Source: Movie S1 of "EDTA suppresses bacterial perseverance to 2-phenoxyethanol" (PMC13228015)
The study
The authors film single cells of Staphylococcus ureilyticus KMC153, a possible cosmetic contaminant, in a microdevice while nutrient broth carrying the preservative 2-phenoxyethanol (PE), with or without the booster EDTA, flows past, and compare single-cell behaviour with population-level viable counts.

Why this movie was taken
It is the representative movie of 1.2% PE without EDTA. Cells taken from agar plates were held between a semi-permeable membrane and a coverslip patterned with cell-trapping microchambers; the circular outlines are probably this pattern, though they are not labelled. SCD broth with PE and propidium iodide was pumped through. Single panel: bright field (grey) overlaid with propidium iodide fluorescence (red), which the authors use to mark dead cells; cells visible without red are counted as live. Confocal microscope, images taken every 5 min; the printed clock runs from 02 h 00 min to 22 h 10 min (elapsed time after flow started, according to the related figure). Scale bar 10 µm.

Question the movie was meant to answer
What does each cell do during PE exposure, in terms of division and death, when, and do related cells behave alike?

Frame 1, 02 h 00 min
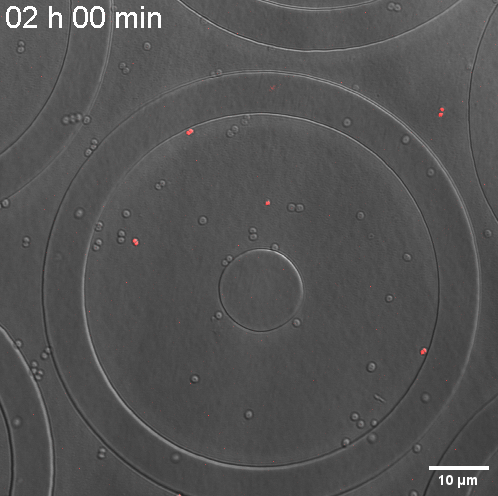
The cells are *Staphylococcus ureilyticus*, Gram-positive cocci about 1 µm across, held beneath a membrane that lets broth, phenoxyethanol and propidium iodide reach them. In staphylococci generally, a growing coccus builds a septum across its middle, then splits into two daughters that often stay attached, and successive division planes rotate to produce clusters. Touching pairs are therefore probably sisters, which lets the experiment ask whether relatives share a fate. Phenoxyethanol is known from other work to disturb the cytoplasmic membrane, dissipating the proton gradient and leaking small solutes. Propidium iodide enters only once the membrane is badly breached, then brightens on nucleic acid, so it reports lost integrity rather than lost growth; an arrested or de-energised cell can stay dark.

After two hours of flow, most cells still exclude the dye. They lie as scattered singles and pairs, with a few groups of three or four, so there are no sizeable microcolonies yet. Around five singles or pairs are already permeable, and in the clearest stained pairs both partners are labelled, hinting at shared fate. These cells may have died on the plate, during loading or early in exposure; this frame cannot say which, nor whether the unstained cells can still divide.

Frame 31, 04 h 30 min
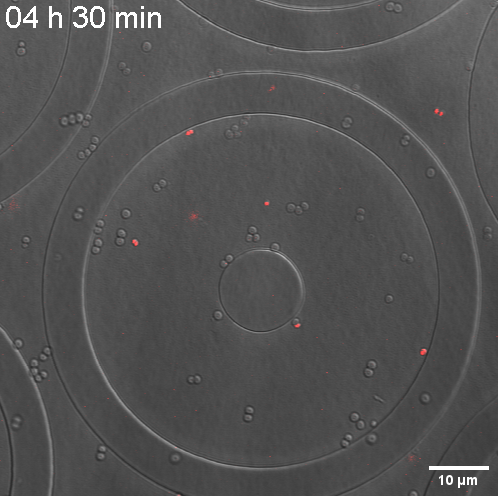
Many cells are still growing and dividing in 1.2% phenoxyethanol: at least eight singles have become pairs and some pairs have become threes, so sisters do not always divide together. Most lineages show at most one division in two and a half hours, slow for a staphylococcus in rich broth. They may be completing septa begun earlier, or growing on a weakened proton gradient; other singles have not divided.

Death now runs alongside division. Beside the central circle, a single resolves into two around 03 h 15 min and only one partner becomes brightly stained, which weakens my earlier hint of shared fate. Elsewhere, a single that looked intact at 03 h 40 min has lost its outline by 04 h 30 min, leaving a diffuse propidium iodide patch beside it; similar patches sit near two other faded cells. This probably marks wall rupture and spilled DNA, unlike the compact stain of permeable cells that keep their shape. Because the patch fades, some deaths could be missed.

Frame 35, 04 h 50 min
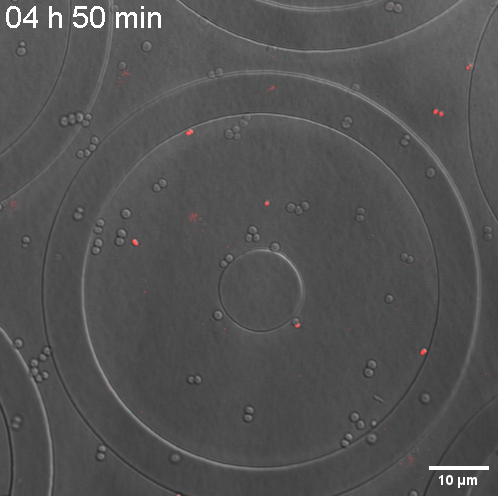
Two more cells die within these twenty minutes, one by each route described earlier. Near the upper-left chamber, one partner of an unstained pair is still intact at 04 h 40 min. By 04 h 45 min it has lost its outline and a diffuse propidium iodide patch lies in its place, while its neighbour stays round and dark. Loss of a whole coccus within five minutes supports wall rupture with spilled DNA over slow fading, perhaps because autolysins keep cutting wall that a de-energised cell cannot rebuild. If the two are sisters, they have again met different fates.

At the right-hand chamber edge, another coccus stains compactly between 04 h 45 min and 04 h 50 min, so its membrane fails quickly but its contents stay in place. The stain forms two adjoining spots, possibly two halves of a dividing cell.

I see no clear new division, but twenty minutes is too short to show arrest at this slow pace.

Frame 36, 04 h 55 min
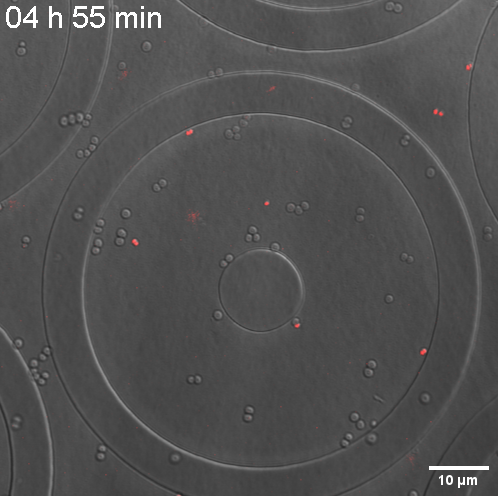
Most cells neither divide nor die visibly in these five minutes, but one lineage divides. In the small cluster beside the lower-left chamber an additional coccus appears, and the cell next to it is pushed outward by less than a cell width while the other neighbours stay put. That is what daughter separation would look like: in *S. aureus* a septated cell cracks apart within milliseconds (PMC4999543), so a complete split within one five-minute step is plausible here too. Flow could nudge cells but would not easily add one.

Elsewhere unstained singles and pairs keep their outlines and still exclude propidium iodide, so their membranes remain sealed, though this does not show whether they are still growing. No further coccus becomes clearly stained, which suggests that the two deaths just before were independent events rather than the start of a synchronous collapse.

The coccus that became permeable at the right-hand chamber edge stays compactly labelled, so its wall still holds the nucleic acid in place after the membrane has failed. The diffuse patches from presumed ruptured cells also persist.

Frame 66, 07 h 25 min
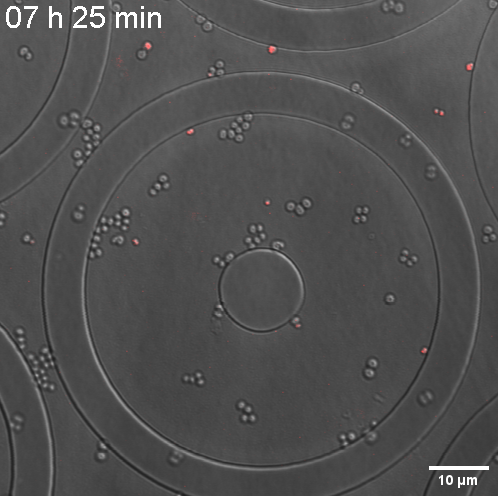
Growth is outpacing death: many lineages roughly double in two and a half hours. Pairs right of centre become fours, one of them a square tetrad, as expected when successive division planes turn at right angles. The trio above the central circle reaches about six, and groups along the left chamber edges merge into microcolonies. Such repeated division weakens my idea that cells were merely completing old septa; probably many keep enough proton gradient to build wall and copy DNA. Yet a right-hand single and a lower-right pair do not divide.

Death continues one lineage at a time, at two speeds. At the lower right, both partners of a pair rupture five minutes apart, at about 05 h 40 min and 05 h 45 min, leaving diffuse propidium iodide and then ghosts, so some relatives do share a fate. The upper-left survivor bursts between 06 h 45 min and 06 h 50 min, two hours after its neighbour. By contrast, the smaller partner of a far-left pair brightens over about half an hour to 06 h 05 min, and a coccus at the top chamber edge does so between 06 h 00 min and 06 h 25 min, both keeping their shape, as slow leakage would look. Near the upper-left survivor, a single divides by 06 h 30 min, but one daughter is permeable by 07 h 25 min. Older compact stains dim while every outline changes too, so focus drift is likelier than DNA loss.

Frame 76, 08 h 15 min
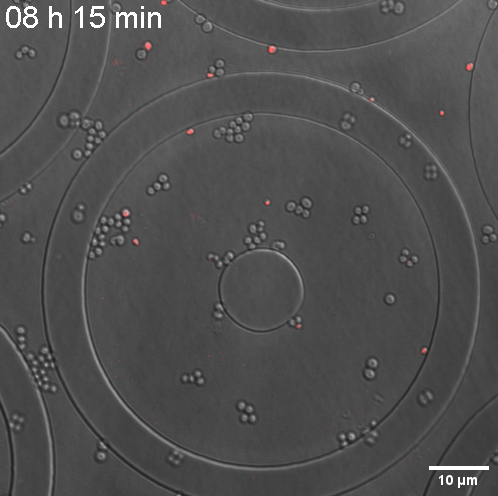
Division still outpaces death. Out-of-focus pairs on the right side of the ring, at the lower left and at the bottom become fours, the trio above and right of the central circle gains a cell, and groups beside that circle keep budding off new cocci by septation. At the circle's lower right, the unstained partner of a permeable coccus becomes two, so a dead neighbour does not stop it. The long-lived right-hand single and lower-right pair remain undivided but dye-excluding, consistent with arrest.

One coccus in the left microcolony takes up propidium iodide while keeping its outline. Most of the rise falls between 07 h 35 min and 07 h 45 min, after which it changes little until 08 h 15 min. This is slower than the failure within five minutes seen earlier, and its neighbours stay dark.

Cells also change place. At 07 h 30 min one of two labelled cocci at the upper right is gone, and a labelled coccus of the same size now sits on the ring edge nearby, so it probably detached and was caught again. By 08 h 15 min two dark cocci have arrived at the far left, where there were none. A labelled coccus close to them looks fainter but keeps its outline, which focus could explain, so I do not read it as recovery or lost DNA. Neither position nor cell number is therefore a pure record of birth and death.

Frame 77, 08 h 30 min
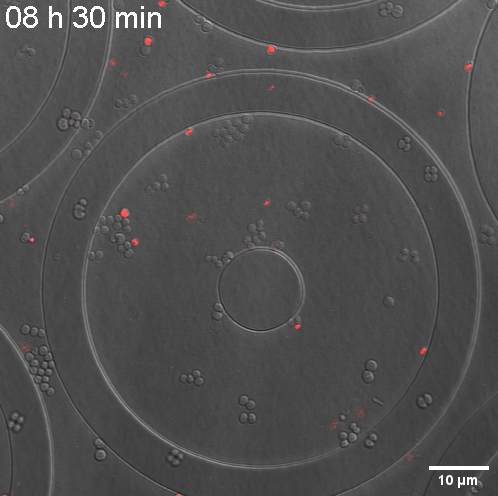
The cells mostly change position in these fifteen minutes, rather than dividing. Cocci in the large groups break apart along weak contacts: three leave the upper-left microcolony as a short row, and the microcolony on the left chamber wall splits, some cocci moving inward beside the permeable one. Several groups shifting together suggests flow or membrane movement acting on loosely joined daughters, so neighbours are no longer reliable evidence of kinship. I count no certain division, and the right-hand single and lower-right pair remain undivided.

One coccus has probably been lost at the lower left. Beside that microcolony a diffuse propidium iodide patch and an empty outline have appeared, and the group has about one coccus fewer, as expected from wall rupture.

Elsewhere propidium iodide looks stronger at nearly every site already labelled, including old diffuse patches and the small far-left coccus, while the focal plane has clearly changed. This probably reflects refocusing rather than a wave of membrane failure, so label strength cannot be compared across this step.

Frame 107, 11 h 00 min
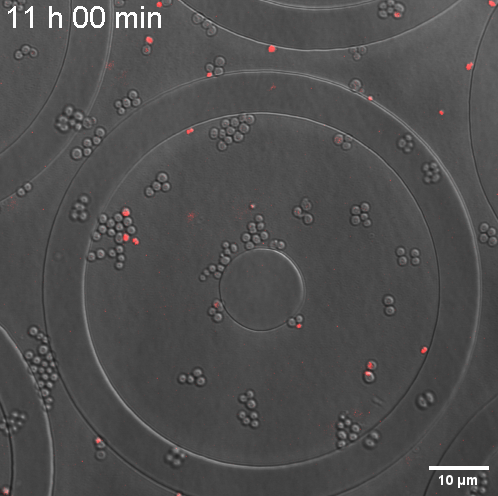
Division continues but is slowing and becoming uneven: the group below the central circle grows from four cocci to about seven, and the one above-left of that circle also expands, while the tetrad-sized groups at the lower left and right barely change. Many lineages therefore fall short of another doubling, possibly as energy or wall synthesis becomes limiting.

The two long-undivided lineages diverge. One partner of the lower-right pair is permeable by 08 h 35 min, its label filling only one part of the cell, perhaps one side of a septum; the other takes up dye gradually from 08 h 55 min to about 09 h 20 min, another shared fate. The right-hand single instead enlarges and splits in two between 09 h 05 min and 09 h 10 min, so I was wrong to read it as arrested; it was delayed, perhaps while restoring its proton gradient.

Elsewhere death stays local. A second coccus in the left microcolony stains by 10 h 00 min, its unstained neighbours remaining intact. Right of centre, one coccus becomes diffusely labelled by 09 h 45 min and stays as a fading outline, while an unlabelled neighbour vanishes between 10 h 20 min and 10 h 25 min, leaving a wisp of envelope: probably a rupture that no stain recorded. At the far left, the dark partner of the labelled coccus has become two or three cells when the whole group vanishes between 10 h 55 min and 11 h 00 min, probably by detachment, so counts at the end would miss both its growth and its one death.

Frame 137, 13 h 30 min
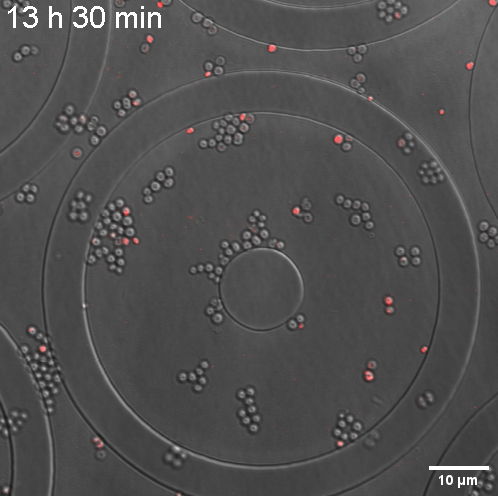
Death is catching up with division as more lineages lose membrane integrity, although others keep growing. The daughters of the delayed right-hand single exclude propidium iodide at 11 h 25 min, yet one is labelled at 11 h 35 min and the other at 11 h 50 min. That late division was therefore not lasting recovery, and sisters again share a fate, fifteen minutes apart. Elsewhere single cocci become bright: at the edge of the large upper group between 11 h 10 min and 11 h 15 min, in the trio right of centre by 12 h 15 min, and in the upper-right trio by 13 h 00 min. The last was faintly labelled for hours, as if slow leakage ended in abrupt failure.

Both partners of a lower-right pair in the ring lose about half their contrast in single five-minute steps, one by 12 h 20 min and the other by 12 h 30 min, leaving ghost-like outlines without clear stain. Such a sudden step, while neighbours keep their contrast, suggests loss of cell contents; as the pair lies out of focus, weak stain may be missed, so probable deaths can escape the dye count.

Meanwhile, a far-left pair becomes four and the compact group right of centre gains cocci, opening into a bent chain by 12 h 15 min, perhaps as daughters separate. New faint labels at 13 h 30 min could be early leakage, but are not yet certain deaths.

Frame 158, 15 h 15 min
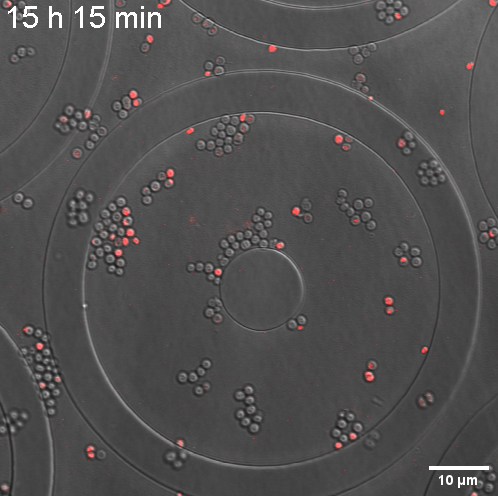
Membrane failure is becoming more frequent and often begins as leakage. Several cocci with faint labels at 13 h 30 min, including one at the upper right of the central circle and one in the right-hand quartet, are bright by about 14 h 40 min, so those labels were early signs of death. By contrast, a coccus at that circle's left edge goes from dark to bright between 15 h 10 min and 15 h 15 min.

Neighbours now tend to fail in close succession. In the short chain above the left microcolony, one coccus takes up dye by 13 h 50 min, filling only part of the cell, and the one beside it is bright by 14 h 25 min. They may be sisters with a similarly weakened envelope, yet the rest of their chain stays dark. The left microcolony likewise loses cocci one at a time.

Division persists but is limited: the group above the central circle adds a few cocci, and the quartet becomes five. Two dark cocci leave the far-left four between 14 h 20 min and 14 h 25 min, probably by detachment.

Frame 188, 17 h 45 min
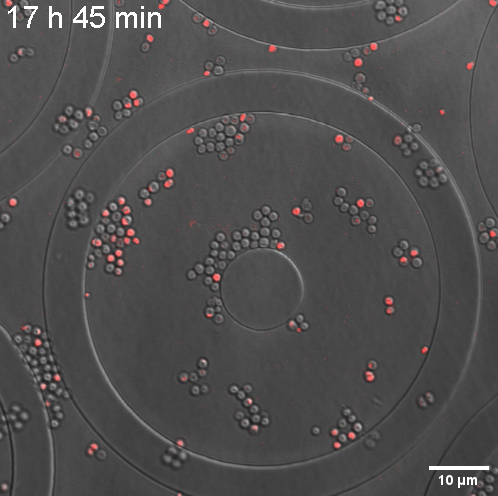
Membrane failure now outpaces division in many lineages, but which lineage a cell belongs to, or its local setting, seems to matter. In the left microcolony, three touching cocci near its lower end become permeable one after another, two by 15 h 40 min and the third by about 16 h 30 min, and others fail at its upper edge. In the short chain above, a coccus at the dark end brightens between 15 h 35 min and 16 h 15 min and the middle one is partly labelled by 17 h 05 min, so death there was not confined to one neighbouring pair.

By contrast, the groups above and left of the central circle keep dividing and nearly merge, with few labelled cells. Perhaps these lineages maintain their proton gradient better. The out-of-focus group left of that microcolony gains little and stains little, but that need not mean survival: one of its cocci loses about 40% of its contrast between 17 h 35 min and 17 h 40 min, as the lower-right ring pair did, while a neighbour keeps its own.

Close relatives can still diverge: one partner of the far-left pair stains by 15 h 40 min, while the other stays dark, probably divides at about 15 h 55 min and moves off. Below the central circle, a previously unstained group gains its first clearly permeable coccus between 15 h 45 min and 15 h 50 min.

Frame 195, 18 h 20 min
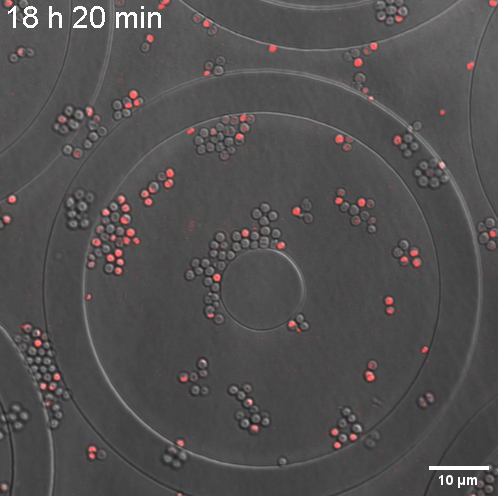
Loss of membrane integrity now reaches lineages that had mostly stayed sealed. In the group above the central circle, a coccus weakly labelled at 17 h 55 min brightens step by step and is clearly permeable by 18 h 10 min, so continued division had not made its lineage resistant. Its neighbours still exclude propidium iodide, which argues against one death triggering the next.

Other cocci fail abruptly: one in the bent chain right of centre between 18 h 00 min and 18 h 05 min, and one in the right-hand quintet between 18 h 15 min and 18 h 20 min. Still others, including one at the central circle's lower right, brighten from existing faint labels, as expected from worsening leakage. The short chain above the left microcolony loses one more cell and is now largely permeable. At the far left, one presumed daughter of the partner that had stayed dark stains by 18 h 20 min, while the coccus touching it remains dark. In the out-of-focus group a second coccus suddenly loses contrast between 18 h 00 min and 18 h 05 min, without clear stain.

Division is slight at most: the group left of the central circle gains about one coccus. A lone dark coccus drifts to the lower chamber wall between 18 h 00 min and 18 h 05 min, showing that cells can still move between sites.

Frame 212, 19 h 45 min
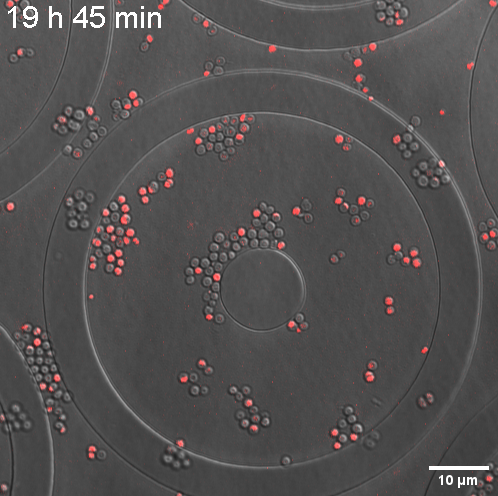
Membrane failure is now the main change, and it reaches the lineages around the central circle that had divided longest. In the group above the circle, one coccus becomes partly labelled between 18 h 30 min and 18 h 35 min and another goes from dark to bright between 19 h 00 min and 19 h 05 min. In the group to its left, a coccus leaks weakly from 19 h 00 min and is bright by 19 h 15 min. Yet these same lineages still divide: septated cocci split in the group above by 18 h 40 min, at 19 h 15 min and by 19 h 45 min, and in the group to its left by 19 h 00 min. Even the heavily labelled right-hand group produces one split at 19 h 30 min. Division and death thus coexist within a lineage, and long growth seems to delay failure rather than prevent it, perhaps because phenoxyethanol damage or energy deficit builds up.

Two nearby but separate cocci in the large upper group are bright by 18 h 35 min, and the right-hand group gains another by 19 h 15 min. The left microcolony leaks further, yet some of its cocci still exclude propidium iodide.

The more recently permeable far-left coccus and the dark one touching it vanish together between 18 h 55 min and 19 h 00 min, probably by detachment. A mostly dark pair appears below the bent chain at 19 h 40 min just as that chain loses its two lower cocci, so it moved rather than being newly formed.

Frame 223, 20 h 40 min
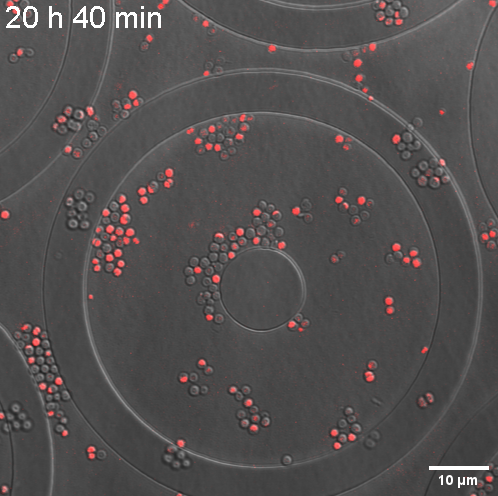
Membrane failure continues one coccus at a time while division has nearly stopped, even in the lineages that persisted longest. The clearest division in these 55 minutes is left of the central circle, where a coccus with a visible septum splits in two between 20 h 00 min and 20 h 05 min, so at least one cell could still finish its division cycle after twenty hours in phenoxyethanol. In the merged groups around the circle, at least three formerly dark cocci are labelled by 20 h 40 min, one of them turning bright between 19 h 45 min and 19 h 50 min, and they are separated by cells that still exclude propidium iodide. This scatter again fits individual damage thresholds better than spread from dying neighbours.

At the upper-left chamber edge, a coccus becomes bright between 20 h 30 min and 20 h 35 min, while the one touching it keeps only the faint label it already had. Weak leakage therefore does not predict which cell fails first. The large upper group, the lower-left microcolony and the group below the circle also gain permeable cells.

The out-of-focus group beside the left microcolony stays undivided. One of its cocci is weakly labelled and others had already lost contrast without bright stain, so its darkness is not good evidence that it is merely arrested.

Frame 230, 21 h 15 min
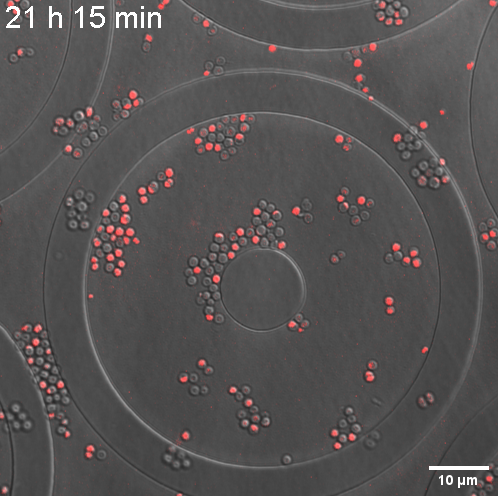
The population is close to standstill: I see one probable division in these 35 minutes, in the upper-right ring group, where an extra small coccus appears and its neighbour is displaced between 20 h 45 min and 20 h 50 min. Membrane failure has slowed too. The groups around the central circle gain no clearly permeable coccus, only faint new label, so the cells that still exclude propidium iodide there are apparently holding out without visibly growing. They may be holding a reduced proton gradient, but dye exclusion alone cannot show that they could recover.

The clearest new failure is beside that dividing group: its dark outer coccus turns bright in place between 20 h 55 min and 21 h 00 min, ten minutes after it was displaced. In the ring group just below, one outer coccus instead brightens from a faint label, consistent with worsening leakage. The abrupt and gradual routes thus both persist to this late stage.

Loose contacts account for most other change. The permeable far-left coccus is lost by 20 h 50 min, probably by detachment, and another separates from its dark neighbours at the lower chamber wall by 21 h 10 min. The upper-left cluster also rearranges without an obvious gain. Lost dead cells would make the remaining population look healthier than it is.

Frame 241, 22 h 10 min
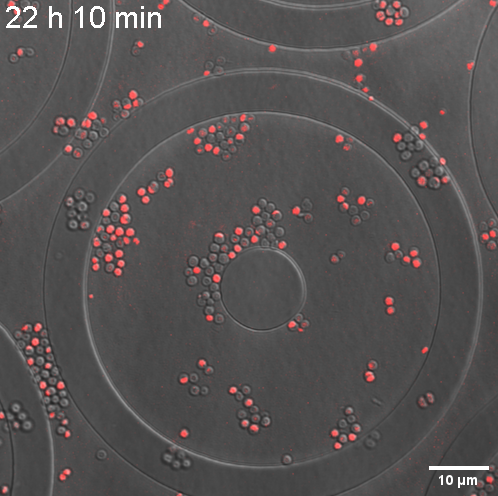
The population ends near growth arrest, with membranes still failing one cell at a time: I count no certain division in the last 55 minutes. In the upper-left cluster, a coccus that excludes propidium iodide at 21 h 15 min is partly labelled by 21 h 50 min and bright by 22 h 00 min, so leakage progressed over tens of minutes. Its cluster rearranges as this happens, but whether loss of turgor loosened contacts or flow moved the cells is unclear. Another coccus at the edge of the upper-right ring group becomes bright, while most of its neighbours stay dark.

The groups around the central circle gain no clearly bright cell and still hold many dye-excluding cocci. Twenty-two hours of 1.2% phenoxyethanol has therefore largely stopped growth without breaching every membrane; whether these cells could regrow is untested here.

At the lower left, a permeable pair separates from its dark neighbour by 21 h 35 min and drifts away, so adjacency at the end understates past contact, and possibly kinship.

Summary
*Staphylococcus ureilyticus* cocci keep dividing for many hours in 1.2% phenoxyethanol, then nearly stop and lose membrane integrity one by one. In *E. coli*, phenoxyethanol dissipates the proton gradient and lowers ATP (PMC5082626); that energy shortage slows growth here is my inference. At 02 h 00 min most cells are scattered singles and pairs that exclude propidium iodide. Division outpaces death until about 08 h 15 min, as pairs become tetrads and then microcolonies. Growth turns slower and uneven by 11 h 00 min, and deaths begin to catch up by 13 h 30 min. Brightly labelled sites rise from roughly 30 at 13 h 30 min to 80 at 17 h 45 min and 170 at 22 h 10 min, levelling off after about 21 h 00 min. Septated cocci still split until about 19 h 45 min; later I see one clear division at 20 h 05 min and one probable at 20 h 50 min. Death takes two main forms: compact staining of cocci that keep their shape, and presumed rupture or emptying that leaves diffuse stain or ghosts. At 22 h 10 min many cocci are permeable, but many still exclude the dye.

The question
The movie answers this partly. Division and death clearly coexist: most starting cells divide at least once by 07 h 25 min, while individual cells die from the early hours onward, with staining commonest after 13 h 30 min. Relatives sometimes behave alike: both cells of the lower-right pair stain between 08 h 35 min and 09 h 20 min, and those of the right-hand pair at 11 h 35 min and 11 h 50 min, after splitting at about 09 h 10 min. By 22 h 10 min the left microcolony is heavily stained, whereas groups around the central circle retain more dark cells. Yet touching cells also diverge, as at 04 h 45 min. Drift, detachment and merging obscure kinship, dark cells may be dead, and there is no untreated comparison here.

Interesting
1. Some cocci rupture within five minutes (04 h 40 min to 04 h 45 min), and others abruptly lose contrast with little stain (12 h 20 min and 12 h 30 min). Autolysins may open walls that cells cannot repair, so dye counts may miss deaths. I am fairly sure of both patterns, unsure of the mechanism. Test autolysin mutants or inhibitors, with a cytoplasmic marker.

2. The out-of-focus group beside the left microcolony grows from one coccus to roughly eight by 13 h 30 min, later stops, and stays largely unstained at 22 h 10 min. It looks tolerant, but two of its cocci lose contrast in single steps at 17 h 40 min and 18 h 05 min, so some are probably dead; stain may also be weak out of focus. Arrest is likely, viability unknown. Refocus on it, wash out phenoxyethanol, follow regrowth and image membrane potential.

3. Some cocci carry faint label for minutes to hours before brightening, while others switch from dark to bright within five minutes (19 h 05 min, 21 h 00 min). Damage may accumulate towards individual thresholds. I am fairly sure of both patterns, though focus affects faint signal. Track membrane potential, ATP and propidium iodide together in single cells, with focus locked.

